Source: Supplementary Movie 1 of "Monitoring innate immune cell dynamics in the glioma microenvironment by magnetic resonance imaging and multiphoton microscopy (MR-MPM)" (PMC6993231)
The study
The authors implant Gl261 glioma cells in the mouse brain under a chronic cranial window, inject fluorescent iron oxide nanoparticles into the tail vein, and follow innate immune cells and nanoparticles by MRI and by multiphoton microscopy in the living, anaesthetised animal.

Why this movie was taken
It belongs to the live microscopy of myeloid cells and nanoparticles in and around tumour blood vessels. The host is most likely a Cx3cr1-GFP mouse, whose monocytes, macrophages and microglia are green; the tumour cells are then unlabelled. Red is the nanoparticle CLIO-TAMRA. Single two-colour panel, excited at 850 nm. A white arrowhead is drawn in the first frame, and a scale bar without a printed length is at lower left. No clock is printed; the frame interval and the time after injection are not stated. The caption gives no description, so the exact event chosen is unsure, and the dark band is not labelled.

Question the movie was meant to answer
How do green myeloid cells behave over time, particularly near the arrowhead, and how does the red nanoparticle signal relate to them?

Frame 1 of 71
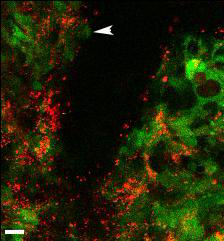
The system is a mouse glioma and its innate immune infiltrate: Gl261 tumour cells, the vessels that feed them, and myeloid cells, which probably carry Cx3cr1-driven GFP and so include resident microglia, macrophages and monocytes recruited from blood. Such cells patrol tissue, crawl along or cross vessel walls, and engulf particles. In other work, dextran-coated iron oxide is taken up by endocytosis and held in lysosomes, so CLIO-TAMRA can mark phagocytes long after injection.

Here GFP-positive cells already crowd the tissue, packed around rounded unlabelled spaces that are probably tumour cells, though small vessels could look similar. CLIO-TAMRA sits in discrete grains and clusters, many overlapping GFP, as expected if myeloid cells have taken it into vesicles; a single optical plane cannot prove it is inside them. Other grains lack GFP and may lie in dim macrophages, endothelium or matrix.

The broad dark band bordered by these grains is plausibly a large vessel lumen. If so, its plasma holds little nanoparticle now, meaning most has been cleared or deposited. A faint GFP-positive cell lies at its edge by the arrowhead. The movie can test whether that cell crawls, crosses or stays, and whether the grains travel with myeloid cells.

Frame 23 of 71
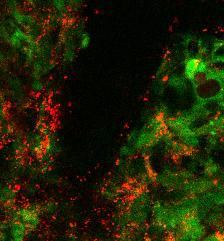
The small GFP-positive cell at the arrowhead has probably begun crawling along the edge of the presumed vessel. It now lies about half a scale-bar length further along that margin, and is brighter, more compact and slightly elongated. The opening images are one held still, so the cell's earlier stillness is not a resting phase, and all the change falls in a single frame step, the one just taken.

Its displacement is local: the large bright phagocyte across the band and most CLIO-TAMRA clusters keep their places, so tissue drift alone cannot explain it. Hugging the border suits a monocyte held to endothelium by integrins, which in other vessels resist flow while actin drives the cell forward. A perivascular macrophage, a second cell arriving or a focal shift remain possible; one step cannot separate them, and the brightening need not mean more GFP.

The cell carries no distinct CLIO-TAMRA grain, whereas the grains around it stay put, as expected if they are held by settled phagocytes or the vessel wall.

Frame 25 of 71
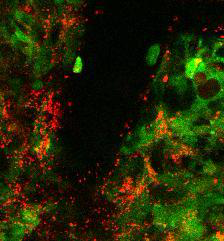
The cell at the arrowhead is crawling rather than drifting. It advances along the presumed vessel margin by nearly its own length in each of two successive frames, always in the same direction, while nearby CLIO-TAMRA grains stay put. It has become a teardrop, broad at the front and tapered behind, as in amoeboid leukocytes, where actin probably pushes the front and myosin pulls in the rear.

A second GFP-positive cell, larger, dimmer and smooth, has appeared inside the band against the opposite margin within one frame. Such sudden arrival strengthens the lumen reading: this is probably a monocyte caught from blood or crawling in from another depth. Its lower signal may mean less Cx3cr1 expression, as in classical monocytes, which carry less GFP than non-classical, patrolling ones in these mice (PMC5742122), or just poorer focus.

The two cells also differ in the CLIO-TAMRA channel. Where their GFP is equally bright, the crawler gives about three times as much signal there, part of it in specks toward its front, although it lies clear of the wall grains. GFP spilling over is therefore not a sufficient explanation; the crawler may hold a modest nanoparticle load, or be more autofluorescent. Neither cell has visibly crossed into tissue.

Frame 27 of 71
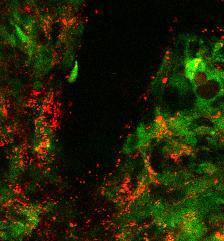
The crawling GFP-positive cell has slowed and stretched. It now moves only about a quarter of its length per frame, against nearly a full length before, but in the same direction. Its body is narrower, with a drawn-out tail, and its front bends toward the presumed vessel wall beside a stationary CLIO-TAMRA grain. The front probably adheres more firmly while the rear is slow to release; a tilt relative to the optical plane could also thin it. The bend may simply follow the wall, and no part has clearly entered tissue. Yellowish specks inside it vary between frames, so nanoparticle uptake remains unproven.

The second, dimmer cell is gone by the very next frame. Its brief stay corrects my idea of a caught monocyte toward a passing contact: it probably let go and was carried off in flow, or left the focal plane. That strengthens the lumen reading and contrasts with the first cell's persistent adhesion. The settled phagocytes and most grains hold their places.

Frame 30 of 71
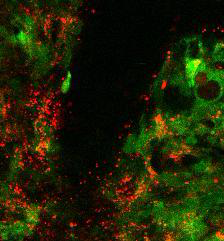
The crawling GFP-positive cell keeps its slow pace, and its advance now resolves into a stretch-and-release cycle. Its front first moves ahead while the rear barely moves, drawing the cell long. The rear then jumps forward, shortening the body and leaving a small hooked end, before the front pushes on again and the tail re-tapers. Net progress is roughly half a cell length. This supports my earlier idea of a slow-releasing rear: actin probably extends the front, while myosin builds tension until rear adhesions give way.

The neighbouring CLIO-TAMRA grain is not strictly stationary, as I wrote; it shifts slightly from the lumen, perhaps nudged, but the cell slides past it. That argues against this grain being inside the cell. The cell follows the wall towards its grain-rich stretch without visibly crossing.

In the tissue, an elongated GFP-positive cell shortens into a compact body, probably by retracting a process, though a slight focal change could contribute.

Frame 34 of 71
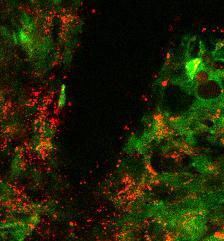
The crawling GFP-positive cell goes through a second stretch-and-release cycle and then nearly stalls. Its rear is pulled in abruptly, leaving a compact oval; after that the tail holds while the front creeps forward, thinning the body again. Net advance is about half a cell length, mostly made during the retraction, which fits rear adhesions, probably integrin-based, giving way under myosin tension before actin extends the front again.

The CLIO-TAMRA grain it was passing stays behind, further evidence that the cell did not carry it. A second grain, previously ahead, now lies on the cell's lumen-facing side without having moved. The cell may therefore be squeezing along or within the wall rather than lying fully exposed to flow, although the grain could sit at another depth. Its front meets the grain-rich stretch of wall, where added CLIO-TAMRA or firmer adhesion might slow it. Neither uptake nor crossing into tissue is visible; a yellowish speck in the tail is within the usual flicker.

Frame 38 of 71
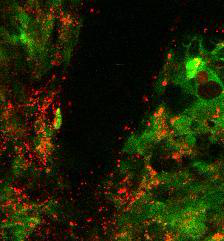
The GFP-positive cell breaks out of its near-stall with a third stretch-and-release cycle, faster than the last two. It pauses, then its rear snaps forward by about half a body length and shortens the body by roughly a third; next, front and rear advance together, and finally the front extends while the rear slows. Net progress is about one cell length. The stall was therefore probably the loading phase of a cycle, with tension building against rear adhesions, and the grain-rich wall did not arrest the cell as I suggested it might.

The cell now meets a CLIO-TAMRA cluster on its tissue-facing side. Its front shows strong CLIO-TAMRA overlap at first contact, then slides beyond while the cluster stays in place, so this overlap is better explained by adjacent material than by uptake. The lumen-side grain is also left behind. Travelling between the two fits movement along or within the vessel wall, still without visible entry into tissue. The large bright phagocyte across the band keeps its position and its CLIO-TAMRA overlap.

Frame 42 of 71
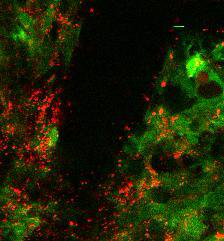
The GFP-positive cell completes a fourth, clearly read stretch-and-release cycle. Its front advances while its rear first holds, then catches up, and finally snaps forward by about half a body length. The body lengthens before shortening, for a net advance of nearly one cell length. Front extension therefore looks less interrupted than release of the rear, as expected if actin protrusion runs on while adhesions at the back resist until myosin tension breaks them.

The CLIO-TAMRA cluster passes from the cell's front to its middle, then its tail, and is left behind in place, which makes uptake of this material very unlikely.

The cell has also broadened and moved slightly toward the tissue, and its front overlaps the next grain-rich patch. It may be spreading beneath or into the vessel wall, an early step toward exit. Following the wall's curve, or the slight focal shift suggested by blurring of fine processes around the large phagocyte, could look the same.

In the current frame a bright streak one scan line thick and about half a crawler's length long appears at the far end of the band. A cell carried quickly through the plane by flow would be caught in just one line, so this is the first clear sign that blood moves in the presumed lumen.

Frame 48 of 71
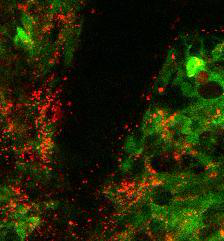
The crawling GFP-positive cell leaves the optical plane, so its fate is now hidden. It first advances along the presumed vessel wall by about half a body length in one frame, as a narrower, dimmer body, then fades to a faint trace within the grain-rich patch over about two frames and is no longer distinguishable. The second cell vanished between consecutive frames; this gradual loss argues against sudden release into flow. The cell may be crawling around the curved wall or moving through it at another depth.

Blood is meanwhile moving past it. In two successive frames a streak one scan line thick crosses mid-lumen and is gone in the next, as expected of cells swept through the plane too fast to be drawn whole. The crawler therefore probably held its adhesion beside a flowing stream.

The tissue has probably shifted in focus too: rounded GFP-positive cells sharpen beside the opposite margin, a CLIO-TAMRA grain there slides more than one of its diameters along the margin, and an elongated cell near the first wall brightens relative to the field. The dimming expected of a cell turning out of the plane needs no exit into tissue.

The CLIO-TAMRA patch remains after the cell has gone, so it belongs to wall or resident cells. The large phagocyte keeps its CLIO-TAMRA overlap despite the shift, modestly strengthening the case for internalised particles.

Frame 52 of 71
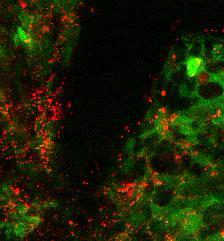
The myeloid network is holding its ground, and no GFP-positive cell visibly migrates through the tissue over this interval. The crawling cell does not reappear along its wall, so whether it rounded the vessel, exited or was carried away remains undecided. A GFP-positive smear at the far end of the band lasts one frame; like the earlier brief visitor, it could be a leukocyte passing in blood, though only its edge is visible.

The rounded GFP-positive cells beside the opposite margin lose their sharp outlines and a fine process emerges nearby, while neighbouring CLIO-TAMRA grains shift slightly and regroup. Such shared, gradual changes suggest a moving focal plane more than coordinated shape change or particle transport.

The large phagocyte keeps its yellowish overlap on the same side, consistent with long-lived lysosomal storage. Beside it, a GFP-negative rounded body carries faint, diffuse red signal, unlike the grains; it may be a dying cell or a labelled GFP-negative cell, but autofluorescence is possible.

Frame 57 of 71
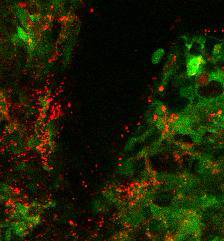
Another GFP-positive leukocyte, probably a blood monocyte, makes contact with the margin of the presumed vessel. It is absent until the current frame, then lies as a smooth oval just inside the band, level with the large phagocyte, with almost no CLIO-TAMRA signal. Its intact outline suggests it was held or slow while scanned. One frame earlier, a streak one scan line thick crossed the far end of the band, as expected of a cell swept past in flow. Together they support a perfused lumen where cells pass quickly or slow at the wall, though arrest cannot be judged from one frame.

At the other, narrowing end of the band, a dim GFP-positive body is beginning to show beside the grain-rich GFP-positive cells, over the last three frames and without jumping in like the lumenal visitors. A settled macrophage extending toward the vessel, or a cell rising into the plane, would both brighten gradually like this.

One CLIO-TAMRA grain along the opposite margin creeps about one of its own diameters, undoing part of the shift it made over the preceding frames, while neighbouring grains barely move. An elongated GFP-positive process becomes clearer beside it. Carriage in a perivascular phagocyte's vesicle is possible, but a reversal fits a tilted structure moving through focus better. The crawling cell has not returned.

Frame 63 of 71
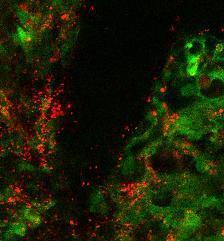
Leukocytes keep making brief visits to the presumed vessel lumen, while one GFP-positive body at its narrowing end comes up and stays. The smooth oval cell is gone one frame after it appeared, so its contact was short-lived, probably ending in release into flow, though loss of focus is possible. Two smaller, elongated bodies appear together a frame later, one near the wall and one far along the lumen, and both vanish by the next frame. Unlike the oval they carry slightly more signal in the CLIO-TAMRA channel than in GFP, roughly ten times its ratio: they may be monocytes bearing nanoparticle or autofluorescent blood cells, perhaps granulocytes.

The persistent body nearly doubles in GFP signal and becomes a rounded mass, larger than the lumenal leukocytes, while nearby CLIO-TAMRA grains mostly stay put. It is probably a macrophage swelling or moving toward the vessel edge, but a cell rising through the plane would look alike.

The large phagocyte narrows gradually by about a quarter to a third and finally shows a dim waist, while its body stays anchored. It may be contracting or rearranging around internal vacuoles. However, the GFP-positive rim beside it sharpens too, so a focal shift may explain much of this. Its CLIO-TAMRA overlap shrinks on the side I called constant, so that evidence for lysosomal storage depends on the plane.

Most CLIO-TAMRA grains along the wall hold position, giving no further support to transport by a phagocyte.

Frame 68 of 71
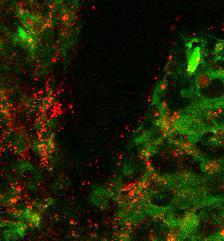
The myeloid cells reshape locally without leaving their places, and the lumen shows no clear new GFP-positive visitor. The large phagocyte loses its dim waist within two to three frames and becomes a more uniform rod, so the waist was not the start of division or fragmentation. Its body may be refilling space once occupied by an internal vacuole, or the plane may now cut through thicker cytoplasm; part of its brightening is shared by the whole field and says nothing about GFP. The rounded, GFP-rimmed space at its end narrows gradually as the rod forms. The phagocyte may be spreading around or into that space, but no engulfed object can be identified.

The rounded GFP-positive body at the narrowing end of the band stops gaining signal and keeps its place beside the grain-rich cells. It behaves as a settled cell rather than a lumenal visitor.

A focal shift probably contributes to the reshaping, because a GFP-positive process along the vessel margin becomes a more continuous strand while the oblique process further along breaks up and fades. The strand resembles a perivascular macrophage flattened against the wall. The larger CLIO-TAMRA grains beside it move little as its outline changes, consistent with particles held in the wall or in settled phagocytes. The phagocyte's CLIO-TAMRA overlap remains small and variable, so uptake is still likely but unproven.

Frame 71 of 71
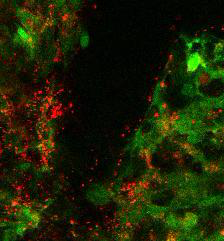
A new GFP-positive leukocyte, probably a monocyte, travels along the presumed vessel wall where the first cell crawled, and likewise heads toward the grain-rich stretch. It is a faint smear one frame before the last, then a smooth oval about one and a half body lengths further along, with almost no CLIO-TAMRA signal. If it is a single cell, it outpaces the earlier crawler, suggesting looser adhesion such as rolling or fast crawling; two separate visitors could look similar. Just before, a bright streak one scan line thick crossed mid-lumen, further supporting flow; so thin a trace cannot show which markers the cell carried.

The large phagocyte shortens from rod to rounded body while a side arm becomes visible, and the dark space at its end reopens. My suggestion that it was spreading into that space is therefore not supported; it is probably redistributing cytoplasm into the arm, though focus may contribute. Its CLIO-TAMRA overlap now lies at the arm's base, consistent with carried vesicles.

The rounded GFP-positive body at the narrowing end of the band is still there as the movie ends, so it has stayed far longer than any lumenal visitor. Wall grains largely hold position, so most CLIO-TAMRA still tracks settled material.

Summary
Gl261 glioma tissue holds a settled myeloid network beside a presumed vessel, the dark band, whose lumen brings in further leukocytes. No clock is printed, so times are frame numbers. Frames 1–22 are one held still. From frame 23, a small GFP-positive cell, probably a monocyte, crawled along the wall from the arrowhead. It moved nearly a body length per frame at first, then from frame 26 about a fifth of a length, in stretch-and-release cycles with sharp rear retractions at frames 29, 32, 36 and 42–43. Actin probably drove its front while integrin adhesions held the rear until myosin tension freed it; in other work monocyte tail retraction on flat surfaces depends on Rho signalling (PMC4848558) and monocyte patrolling on LFA-1 (PMC5742122). It faded from the plane at frames 43–45, its fate unseen. Other leukocytes made contacts lasting one frame (25, 57), thin streaks (frames 42, 44, 45, 56, 69) suggested flow, and another cell reached the first cell's wall at frames 70–71. A rounded GFP-positive body emerged gradually at the narrowing end of the band from about frame 55 and stayed. Other settled myeloid cells reshaped in place, partly through focal shifts. CLIO-TAMRA stayed mostly in grains along the wall and in tissue, often overlapping GFP, while the plasma carried little.

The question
The movie answers partly. Clearly, the GFP-positive cell near the arrowhead crawls along the presumed vessel margin in one direction (frames 23–43) while bright tissue-resident cells stay put, and most later visitors remain only briefly. It does not show extravasation: the crawler's entry into tissue was never visible. CLIO-TAMRA mostly follows settled material, and the grains and cluster the crawler passed were left behind (frames 27–42). That does not make the crawler nanoparticle-free: in open lumen (frames 24–26), at equal GFP brightness, it gives two to three times the CLIO-TAMRA-channel signal of the visitors at frames 25, 57 and 71. A modest load is plausible, autofluorescence possible. A companion movie from the same study marks lumenal cells with strong signal in both channels among others with almost none. The large phagocyte's CLIO-TAMRA overlap persists but varies with focus, so uptake is likely but unproven. The band's identity as a vessel is also inferred.

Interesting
First, the crawler switched from fast, compact movement to slow stretch-and-release before it was among the dense wall grains, nearly stalled at their edge (frames 33–35), then sped up again among them (frames 36–43). Grain density therefore does not set its speed. Local differences in endothelial adhesion, or motion partly out of the plane, could; both are guesses. Integrin- or ICAM-1-blocking antibodies, an endothelial label and three-dimensional imaging would test this.

Second, two brief lumenal bodies at frame 59 gave at least as much signal in the CLIO-TAMRA channel as in GFP. They could be circulating phagocytes carrying nanoparticle, as the companion movie makes plausible, or autofluorescent blood cells. The single-line streaks are too thin to classify. Imaging before injection, spectral detection and flow cytometry of blood would separate these.

Third, the rounded GFP-positive body that came up beside the vessel (frames 55–71) could be a macrophage moving toward the lumen, a leukocyte that settled, or a cell rising into focus. Its persistence is clear, its origin is not; z-stacks over time would show it.

Fourth, a rounded GFP-negative body with diffuse red-channel signal stays beside the large phagocyte from frame 1 to frame 71. It could be a dying tumour cell, a labelled GFP-negative cell, or a cell being engulfed. Labelled tumour cells, a death marker and z-stacks would show which.

